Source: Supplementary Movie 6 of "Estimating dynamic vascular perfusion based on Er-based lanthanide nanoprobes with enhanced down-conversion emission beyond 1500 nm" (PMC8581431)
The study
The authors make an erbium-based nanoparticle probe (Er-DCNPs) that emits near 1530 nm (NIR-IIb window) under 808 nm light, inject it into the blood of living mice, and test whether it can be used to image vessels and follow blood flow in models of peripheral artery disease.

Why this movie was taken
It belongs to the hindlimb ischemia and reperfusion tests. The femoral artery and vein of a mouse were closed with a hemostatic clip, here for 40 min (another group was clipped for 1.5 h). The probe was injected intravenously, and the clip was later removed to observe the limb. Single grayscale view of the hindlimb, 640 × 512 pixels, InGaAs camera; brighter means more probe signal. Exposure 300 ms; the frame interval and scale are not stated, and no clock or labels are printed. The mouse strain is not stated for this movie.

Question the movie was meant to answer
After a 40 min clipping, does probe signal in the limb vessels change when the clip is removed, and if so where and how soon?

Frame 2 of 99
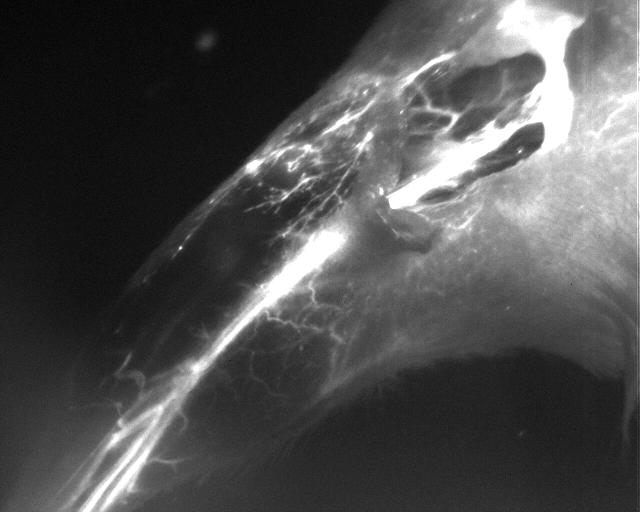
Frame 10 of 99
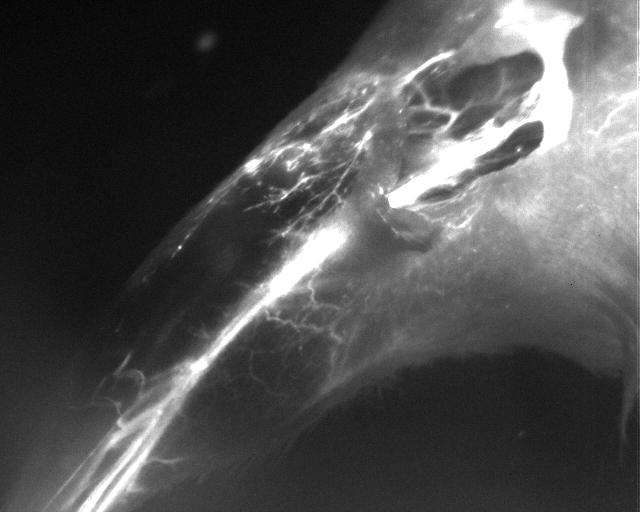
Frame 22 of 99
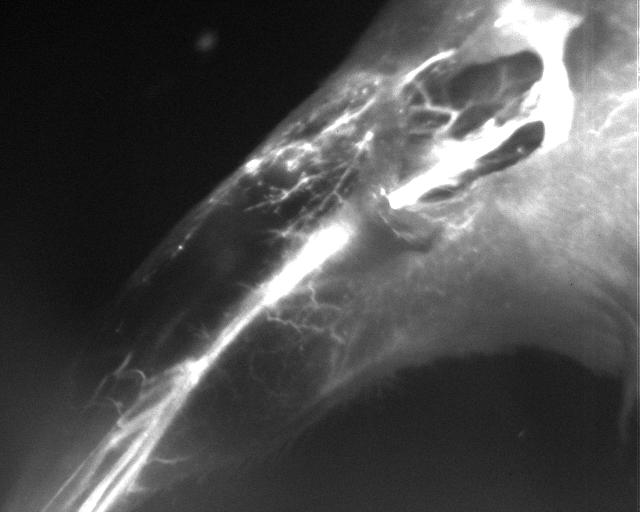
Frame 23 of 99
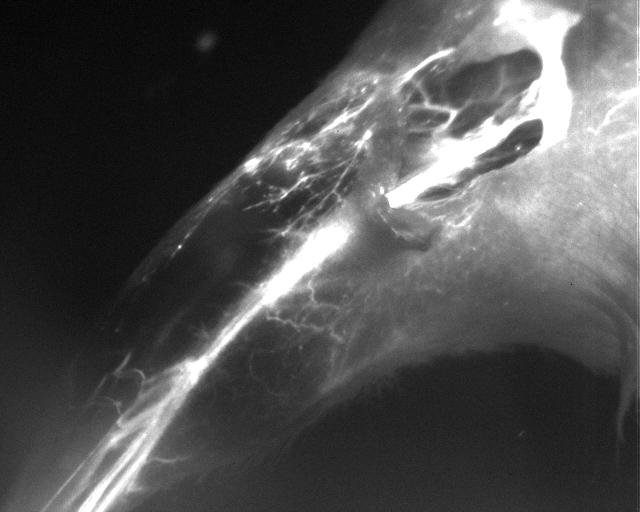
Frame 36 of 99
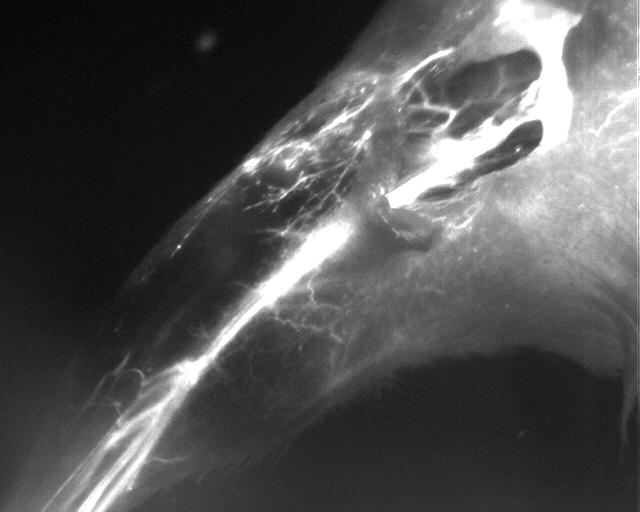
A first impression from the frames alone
One channel of a paired vessel empties after clip release, then refills as a slow front moving toward the main bundle. Seen: the wide channel loses probe until about frame 40 while the thin line beside it stays bright. From about frame 60 signal returns at the end away from the bundle, rounds the bend and moves toward the bundle, mostly over frames 75 to 90. Known: a vein runs beside a small artery and carries blood toward the trunk. Inference: the wide channel is a small vein. It is first drained, narrowed or filled with probe-poor blood from ischaemic tissue, and labelled blood then arrives through the capillary bed. The delay would then reflect transit through the microcirculation, a readout of tissue reperfusion that trunk brightness cannot give. The background does not mention it.

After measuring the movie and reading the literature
A small leg vein refills late and slowly
After a mouse's leg artery and vein are unclamped, one small looping leg vessel, probably a vein, first goes dark from the trunk end outward and later refills as a slow front moving toward the trunk, while the thin vessel beside it stays bright; whether blood really flowed backward at first is not proven.

What could not be tested comes first: there is no vein label, no direct flow measurement and no second 40-min mouse. Everything below concerns one channel in one animal.

When a clamped limb is reopened, bright trunk vessels say that blood has entered; they do not say that small veins are draining. One small looping channel on the lower leg tells a separate story, and the reader's observation holds. After registration (residual at most 0.06 px) the channel loses about 20 grey levels by frame 30 and stays dark to about frame 60. Label then advances from the feeding branch (half-rise frame 66), past the V-junction (78) to the bundle end (91). Feeder and channel share one slope, 0.67-0.68 frames per pixel, as expected of one moving column. The companion shows no such cycle. Rotation, focus and gain do not explain this.

The emptying is also a front, and it runs the other way: frame 5 at the bundle end, frame 32 at the V, slope -1.00. On the trunk side of the bend, a dark dip later travels trunkward ahead of the returning label (frames 80-99). Brief backflow, a stall and then forward drainage would produce this.

Several measurements speak against that simple picture. The darkest point stays near one place from frame 3 to 66, and the V-side edge of the dark zone moves toward the trunk early on, so it is not one translating plug. The early rise on the trunk side is discontinuous, and the dip fades after s=63 (all). The feeder dims toward the V at about the same time, with no identified exit. The bright rims around the dark core may be neighbouring vessels, so narrowing is not excluded. I therefore hold backflow at about even odds, while the late refill front is near certain. Venous identity is likely but inferred; capillary transit as the cause of the delay is untested.

The slow trunkward front also appears in Movie 7, over the last part of the vessel; the emptying appears in 0 of 2 other movies.

The paper's text says only that signal rises within 2 s, but its Figure S15A shows the loop as a stub at 17.4 s, filled at 24.4 s and joined to the trunk at 29.8 s, without comment. An earlier study with the same clip model reports slow, delayed fronts in veins and branch vessels. The late refill is therefore a known kind; only the opposite-direction emptying is left as possibly new. Vein labels, Doppler or vein-only clipping would settle it.

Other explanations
(1) Limb rotation or focus: about 0.02; registration and companion position speak against it. (2) Bleaching, gain, saturation: about 0.01; neighbours and background rise while the lumen falls. (3) Narrowing starting at the bundle end, then reopening: about 0.2 for the drain. Two rims remain around a dark core, but these could be two small companion vessels rather than the lumen wall, so this is not excluded. (4) Forward washout by probe-poor blood, the first reader's version: about 0.2. The V-side edge and feeder timing fit it; the drain front inside the channel runs the wrong way for it. (5) Local mixing or inflow from overlapping bundle vessels at the trunk end: about 0.1. (6) Late-filling small artery: about 0.1; final flow toward the trunk and the earlier companion are against it, but nothing labels the vessels.

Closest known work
Nearest: PMC7303218 (LZ-1105, Nat Commun 2020), opened and its hindlimb section read; figure and movies not seen. Same: artery-vein clip, moving NIR-II front in 'occluded veins', delay growing with clip time (0.28 min after 1 h), delayed branch vessels. Differs: no emptying before refill and no opposite-direction fronts in the passages read. PMC8581431 (source), opened: see above. PMC2626246, opening of abstract only: ICG time series for tissue perfusion. PMC8202190, opening of abstract only: deliberate retrograde venous perfusion in pigs. What is left as new: only the trunk-to-V emptying before the refill, in one channel.

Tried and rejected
Drift, rotation, gain. A first Movie 7 kymograph missed the vessel through a coordinate offset, redone. Edge tracking of the dark zone as one translating plug did not support that picture. Left branch as exit during the drain: outward timing from the V, slope 0.33 frames/px, rho 0.76 at half-rise, but 0.06 at 30%; weak. A second darkening further along the bundle (s=72-96) starts at about the same time but was still falling at frame 99, so I cannot say it is the same plug. Other channels with a dip then a rise are confounded by early limb settling.

